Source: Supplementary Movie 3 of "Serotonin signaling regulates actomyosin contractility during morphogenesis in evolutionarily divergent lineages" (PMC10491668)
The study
The authors change the levels of serotonin, its receptors and related signalling proteins in Drosophila embryos, and film the ectoderm during germ-band extension, when the tissue narrows along the dorsal-ventral axis and lengthens along the anterior-posterior axis as cells exchange neighbours. They also treat chick embryos with a serotonin receptor blocker.

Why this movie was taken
It compares a control embryo (top) with one overexpressing the wild-type serotonin receptor 5HT2A (5HT2A++, bottom). Left panels: Myosin II, by its tagged regulatory light chain (sqh::mCherry). Right panels: E-cadherin (Ecad::GFP), marking cell-cell junctions. The paper measures myosin at junctions and in the medial-apical region of cells, and calls vertical junctions dorsal-ventral oriented. Live imaging with a 100X objective; each frame is a maximum projection of the 10 most apical planes, 0.5 µm apart, every 15 s. The printed clock runs from -05:00 to 20:00 (min:sec); what time zero marks is not stated for this movie. Scale bar 10 µm.

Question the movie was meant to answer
Does overexpressing 5HT2A change the amount, location or timing of Myosin II in ectoderm cells, and if so, how?

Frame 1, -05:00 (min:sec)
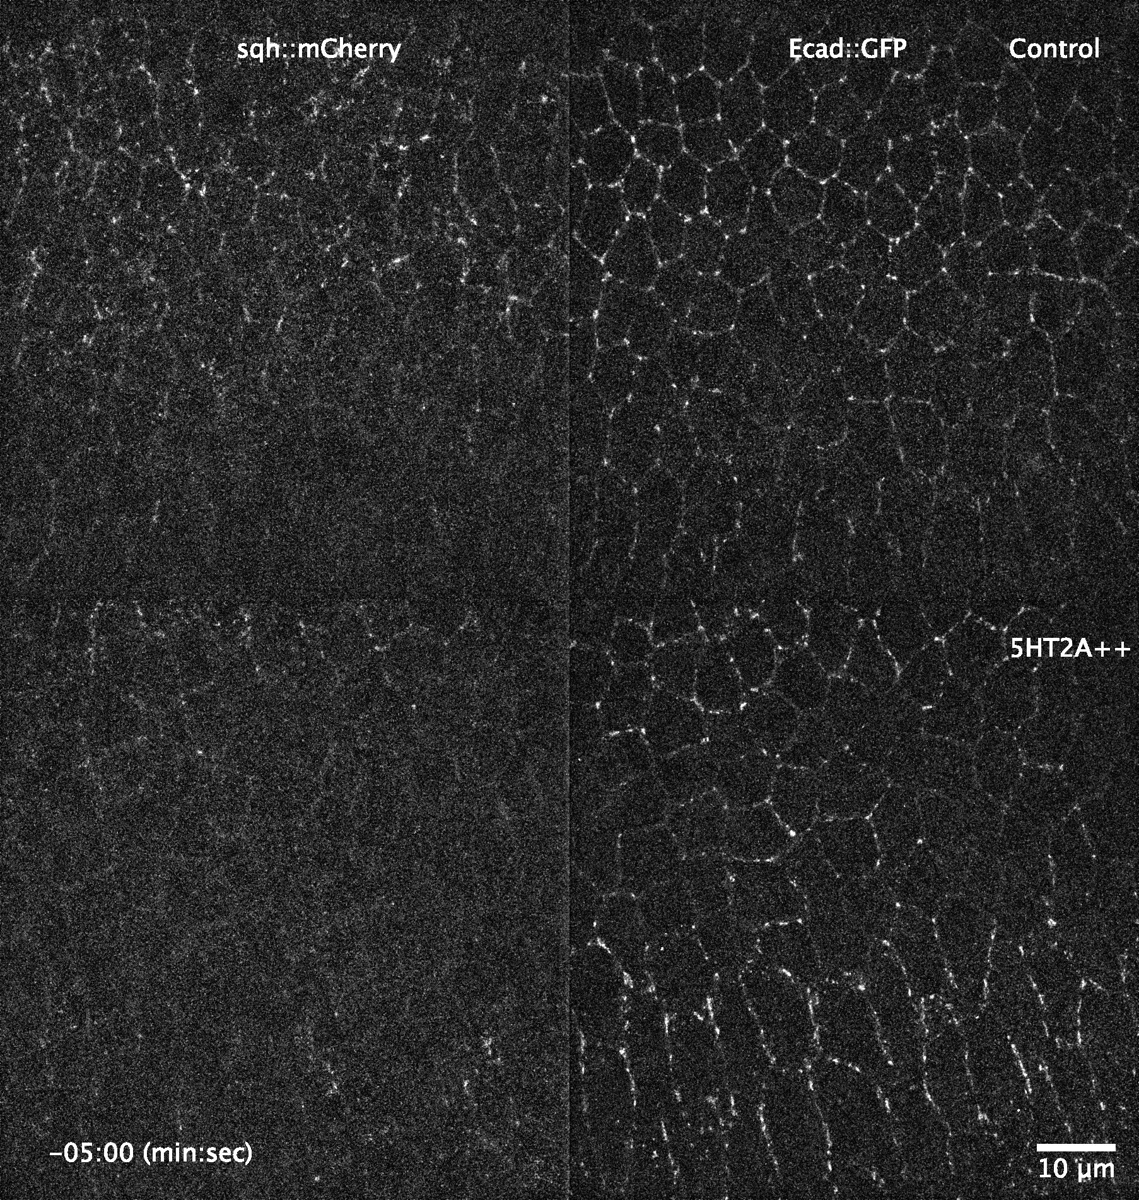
The ectoderm here is a single epithelial sheet, its cells joined near their apices by E-cadherin junctions and pulled on by actomyosin. Known work shows that Rho1 and Rok activate Myosin II in pulsing medial-apical networks and, more strongly, along dorsal-ventral-oriented (vertical) junctions. These junctions shrink and new ones grow along the anterior-posterior axis, so neighbours exchange and the tissue lengthens. G-protein-coupled receptors feed the Rho1 pathway. The experiment asks whether extra 5HT2A, a serotonin receptor of this class, changes how much myosin is recruited, where, or when.

Both tissues appear to be at an early, low-tension stage. In the control, sqh::mCherry forms scattered puncta and a few broken vertical lines, mostly among compact polygonal cells outlined by E-cadherin, so planar-polarised recruitment may be just starting. The 5HT2A++ cells carry even less myosin, so no excess is visible yet. Toward one margin, 5HT2A++ cells are strongly elongated dorsoventrally, with E-cadherin in clusters along their long vertical junctions; control cells show this more mildly. Pulling by the invaginating mesoderm is a probable cause, though it lies out of view. Unequal staging or position, and curvature carrying cells out of the shallow projection, could also explain these starting differences.

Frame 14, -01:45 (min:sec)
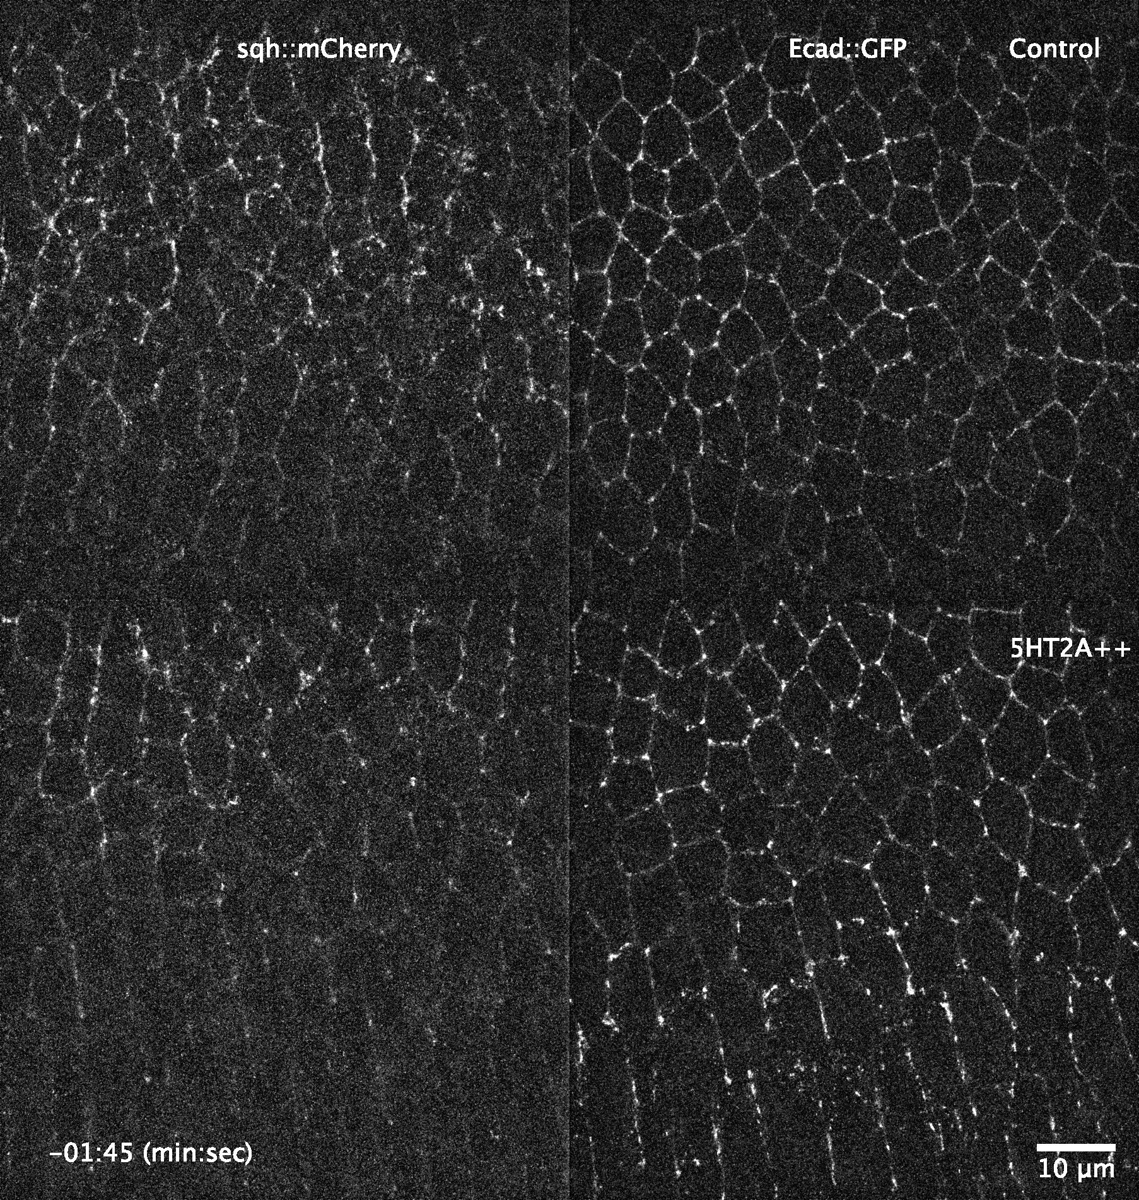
Both ectoderms are now loading Myosin II onto their junctions, with a clear dorsal-ventral bias. In the control, the scattered puncta have given way to bright vertical lines, some running past several cells as supracellular cables, and fainter myosin has spread to junctions of cells that carried almost none. Clusters also lie inside some apices, probably part of the medial network.

The 5HT2A++ cells stayed nearly blank until about -03:30, then formed vertical myosin lines from about -02:45, mostly among the compact cells. Extra receptor has therefore not abolished planar polarity, and total myosin still looks no higher than in the control. The late but quick rise could mean a slightly younger embryo as easily as altered signalling.

Some control vertical junctions are already shortening; one between two dorsal compact cells fell from about 3 to 2 µm. The vertical junctions followed in 5HT2A++ stay long, and no new contact has opened in either sheet. Both sheets also slid roughly 5 to 10 µm ventrally, consistent with continuing pull by the mesoderm, and cells at the 5HT2A++ margin remain stretched.

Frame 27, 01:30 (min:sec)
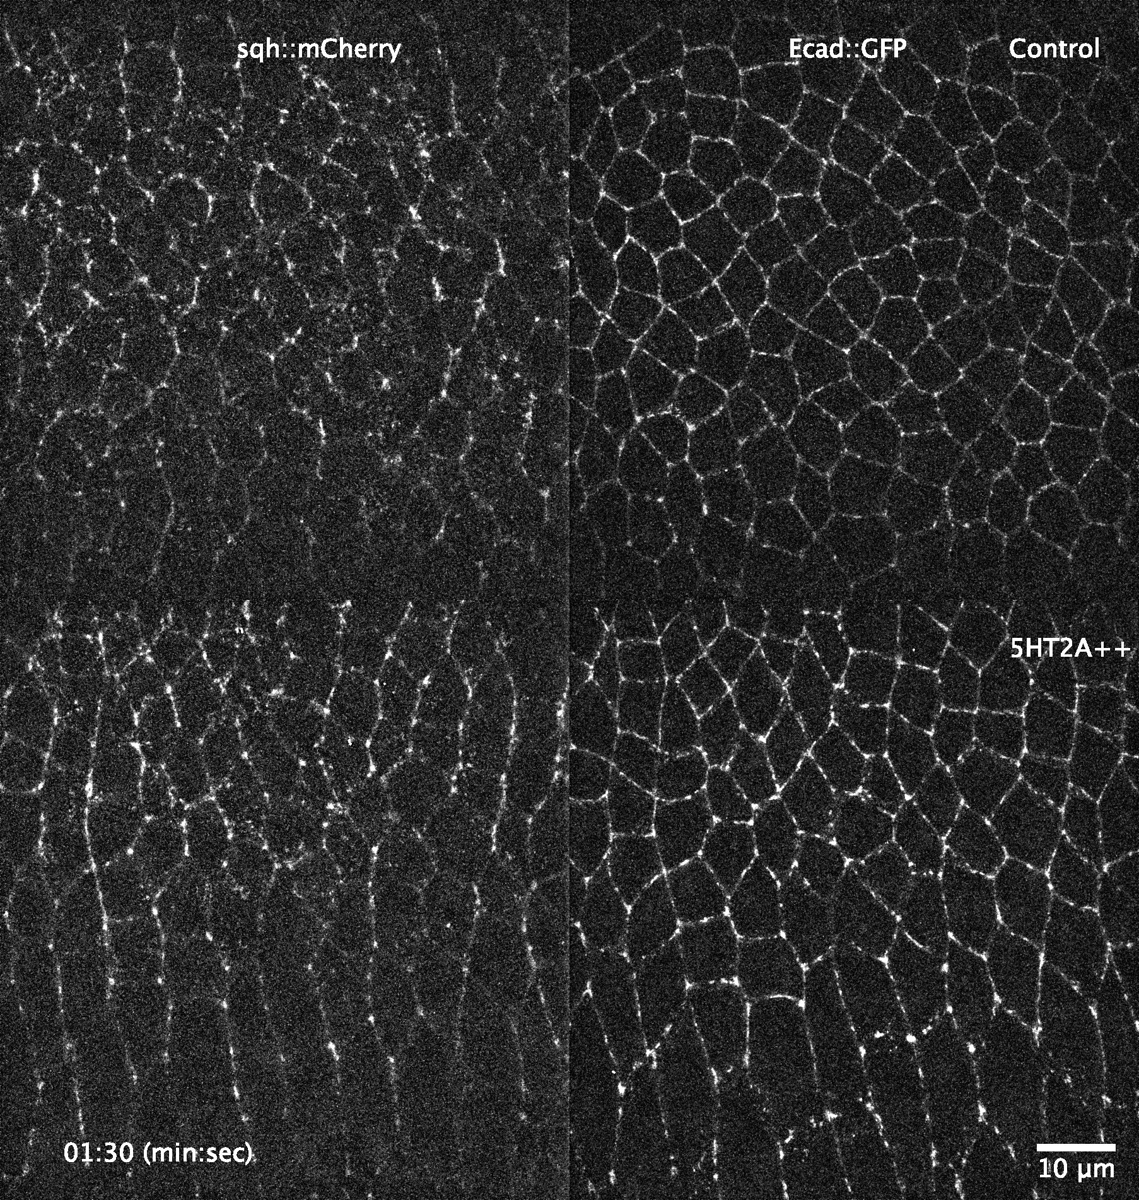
The 5HT2A++ ectoderm has now loaded its vertical junctions with Myosin II, catching up with the control and in places appearing to exceed it. Short sqh::mCherry lines among the compact cells brightened around 00:00 to 00:30, then joined into cables several cells long that reach into the stretched cells, which carried little myosin before. Puncta also appear inside some compact apices, but most of the gain is junctional.

The control kept its myosin but redistributed it: its early cables are more broken, with foci at vertices, inside apices and on junctions of other orientations. It is also using that myosin. Several vertical junctions that were 2 to 4 µm long have collapsed to four-way vertices, the first half of a neighbour exchange.

None of the 5HT2A++ vertical junctions followed has collapsed yet, so control intercalation is ahead, which fits a younger 5HT2A++ embryo. The myosin rise is a first hint that extra receptor amplifies Rho1-driven recruitment where polarity already directs it, though staging or focus could contribute, since E-cadherin outlines also sharpened in 5HT2A++. Both sheets moved about 10 µm ventrally, probably under mesoderm pull, so new cells enter from the dorsal side.

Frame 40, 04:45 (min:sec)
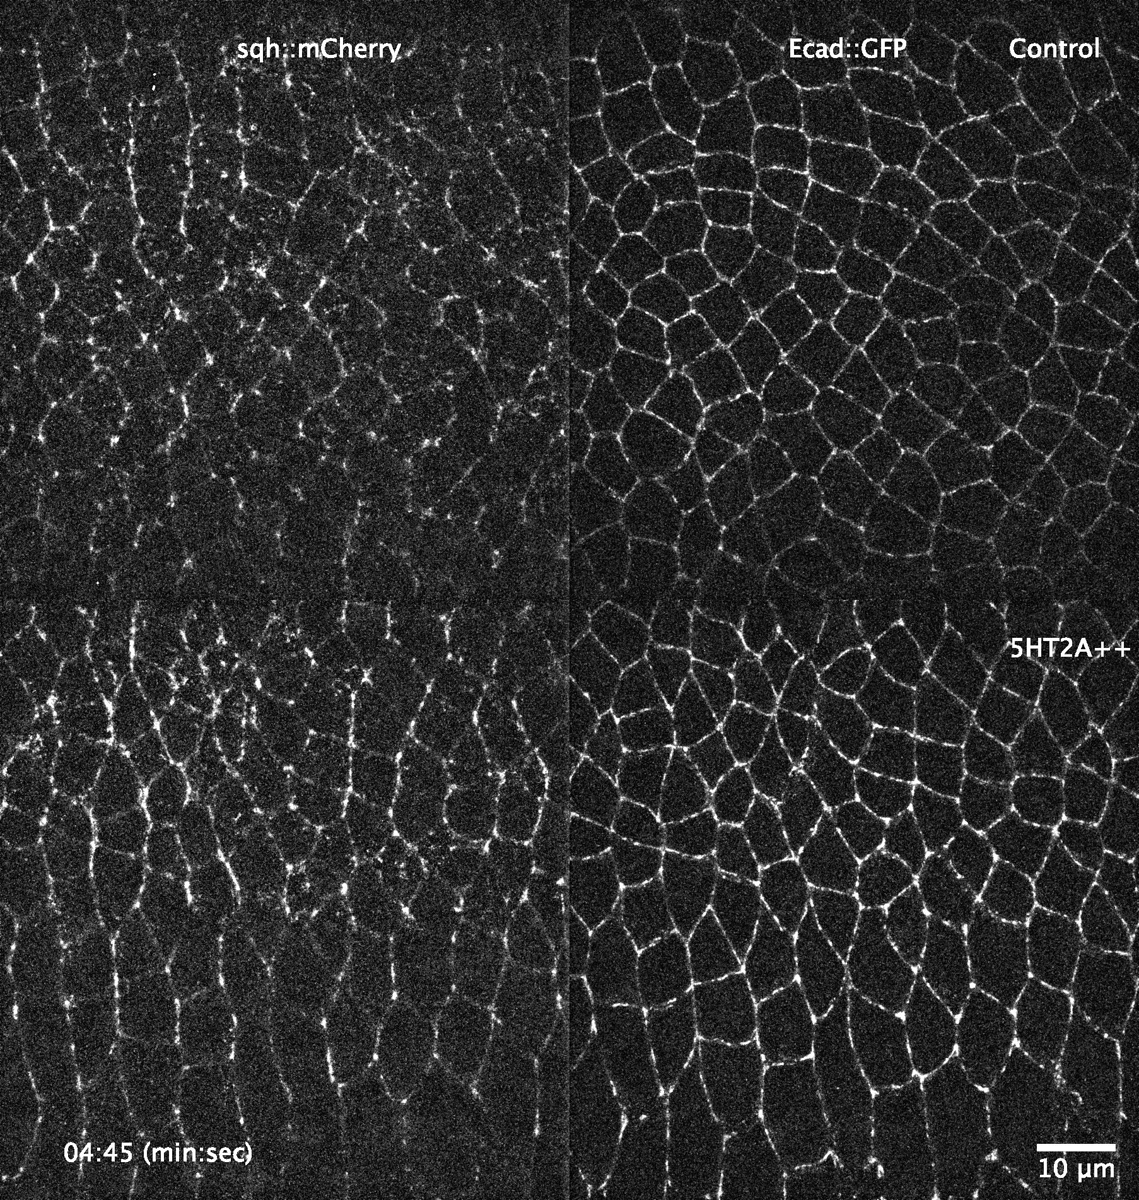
The 5HT2A++ ectoderm now clearly holds more junctional Myosin II than the control, still concentrated on vertical junctions. Among its compact cells, sqh::mCherry lines thickened into bright cables around 03:00 and have stayed strong since, while individual segments broke up and re-formed. Punctate clusters have also spread over some apices, suggesting that the medial pool is growing too, though less conspicuously. The control still recruits myosin: vertical lines re-form in part of the field, but they are thinner and intermixed with scattered foci.

The persistence of this difference strengthens the idea that extra receptor amplifies Rho1–Rok signalling without overriding polarity. Staging and focus remain alternatives, because E-cadherin is also brighter in 5HT2A++.

Neighbour exchange is under way in the control: at least six collapsed vertical junctions have reopened as transverse contacts, some already 2 to 3 µm long. In 5HT2A++, only a few vertical junctions among the compact cells have shrunk to four-way vertices. More junctional myosin has therefore not brought earlier exchange here. Both sheets slid about 8 µm further ventrally, and the 5HT2A++ margin cells in view are less elongated, partly because compact cells moved in.

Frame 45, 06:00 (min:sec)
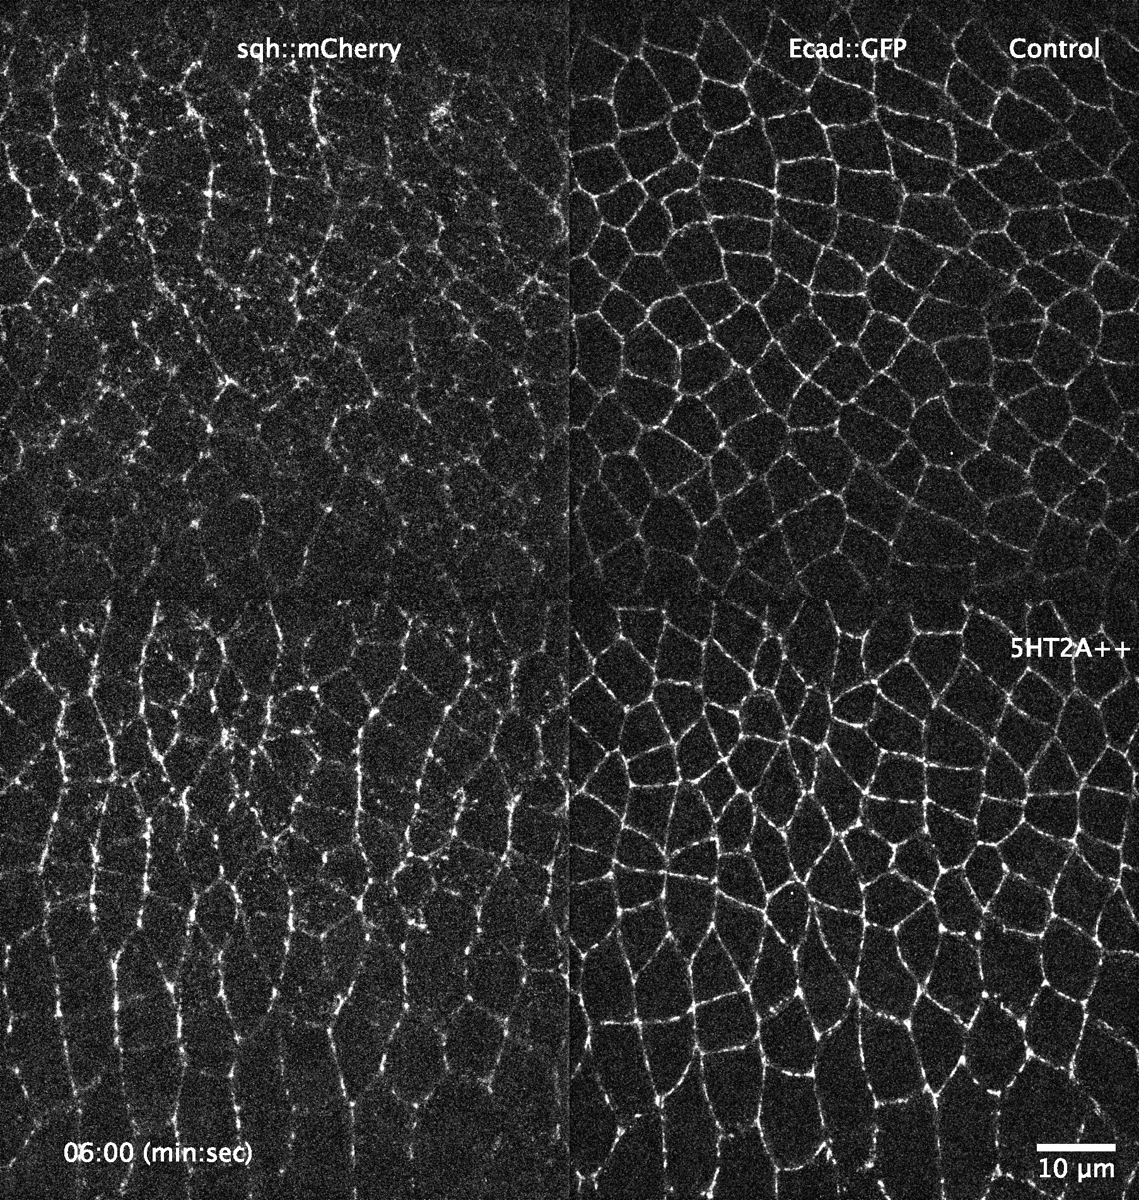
The 5HT2A++ ectoderm is organising its extra Myosin II into longer supracellular cables rather than spreading it evenly. Vertical sqh::mCherry lines now link several cells and run more continuously from the compact region into the stretched cells. Transverse junctions carry only faint myosin, apart from brief brighter segments, so polarity holds. The control still forms vertical lines and small apical clusters, but they are thinner and more fragmented.

Apical clusters in 5HT2A++ changed place within tens of seconds, and several prominent ones faded while the cables persisted. This weakens the earlier suggestion of a growing medial pool; pulsatile assembly fits better, with the lasting excess at junctions.

Among the compact 5HT2A++ cells, E-cadherin contacts converge on four-way vertices and a rosette-like arrangement, as expected if a shared cable draws vertices together, but their new transverse contacts have yet to lengthen. Some long myosin-rich cables did not visibly shorten; neighbours or ventral pull may resist their load. The control meanwhile continues to open and lengthen transverse contacts, so the sheet with less myosin is further through its exchanges. Staging and focus differences remain possible.

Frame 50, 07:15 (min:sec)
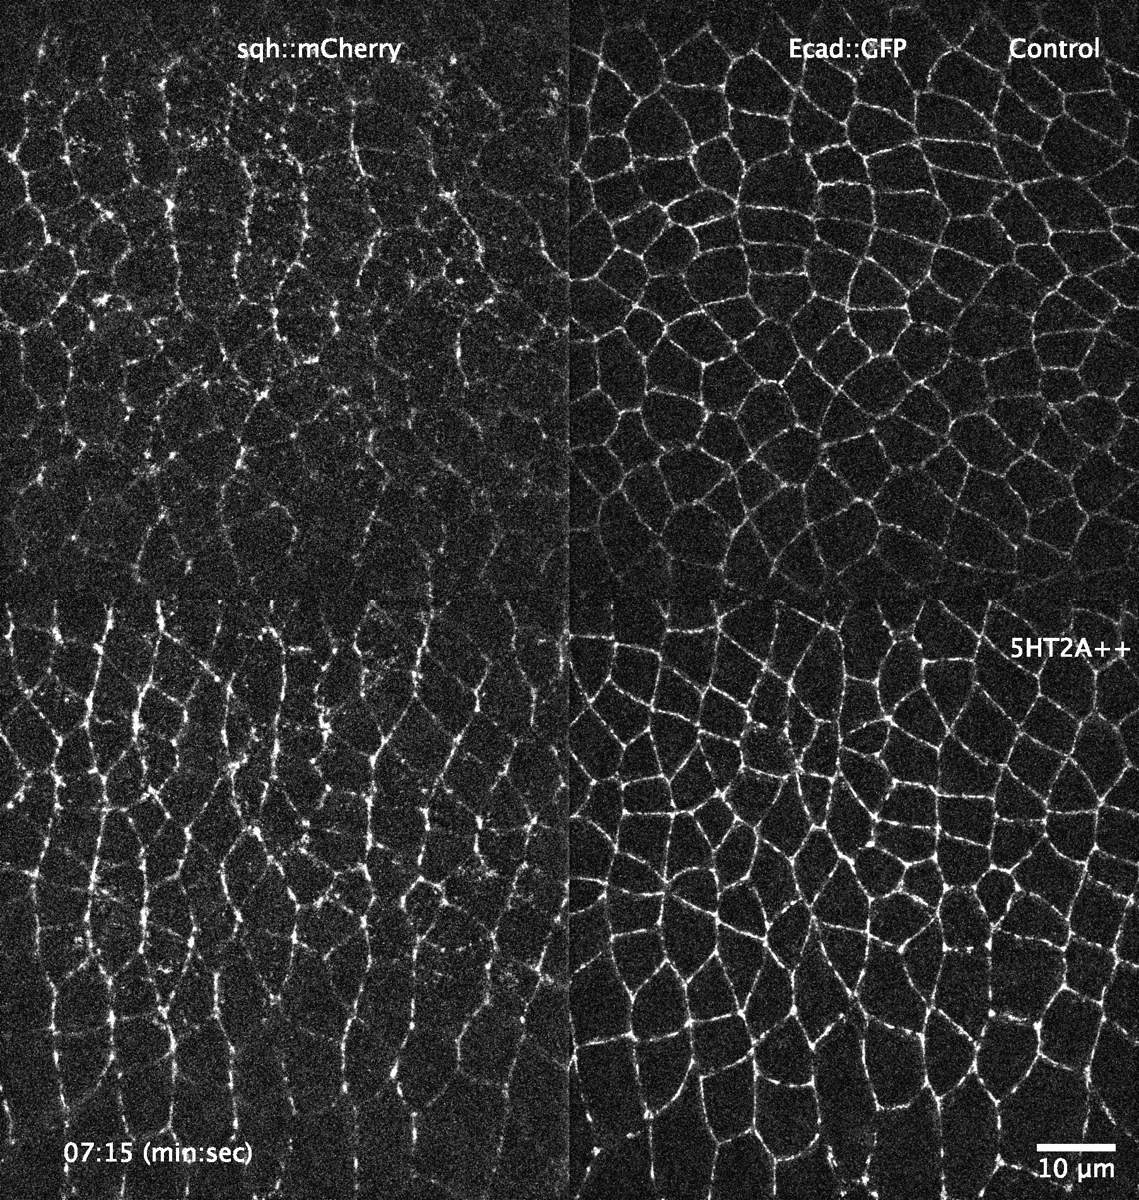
The 5HT2A++ ectoderm is holding its junctional Myosin II excess while its medial pool comes and goes. sqh::mCherry puncta spread over many compact apices around 06:15 to 06:30, largely cleared by 07:00, and are now reappearing in smaller groups, whereas the vertical cables persisted and brightened near the dorsal end of the view. That contrast supports pulsed medial assembly alongside a more stable, probably tension-bearing junctional pool.

Polarity remains but is not absolute: oblique junctions also carry myosin, and a few small compact cells are outlined on nearly every side. Extra receptor may raise Rho1–Rok activity somewhat beyond vertical junctions, although such contacts could simply be rotating during rearrangement.

The 5HT2A++ cells now also complete a neighbour exchange: a vertical junction in the compact region, about 2 µm long before it collapsed near 04:00, has reopened as a transverse contact. In the control, parallel vertical lines re-form, still thinner and patchier, between a stack of cells with long transverse and short vertical junctions, and earlier transverse contacts keep lengthening. Intercalation therefore runs in both sheets, with the control several minutes ahead.

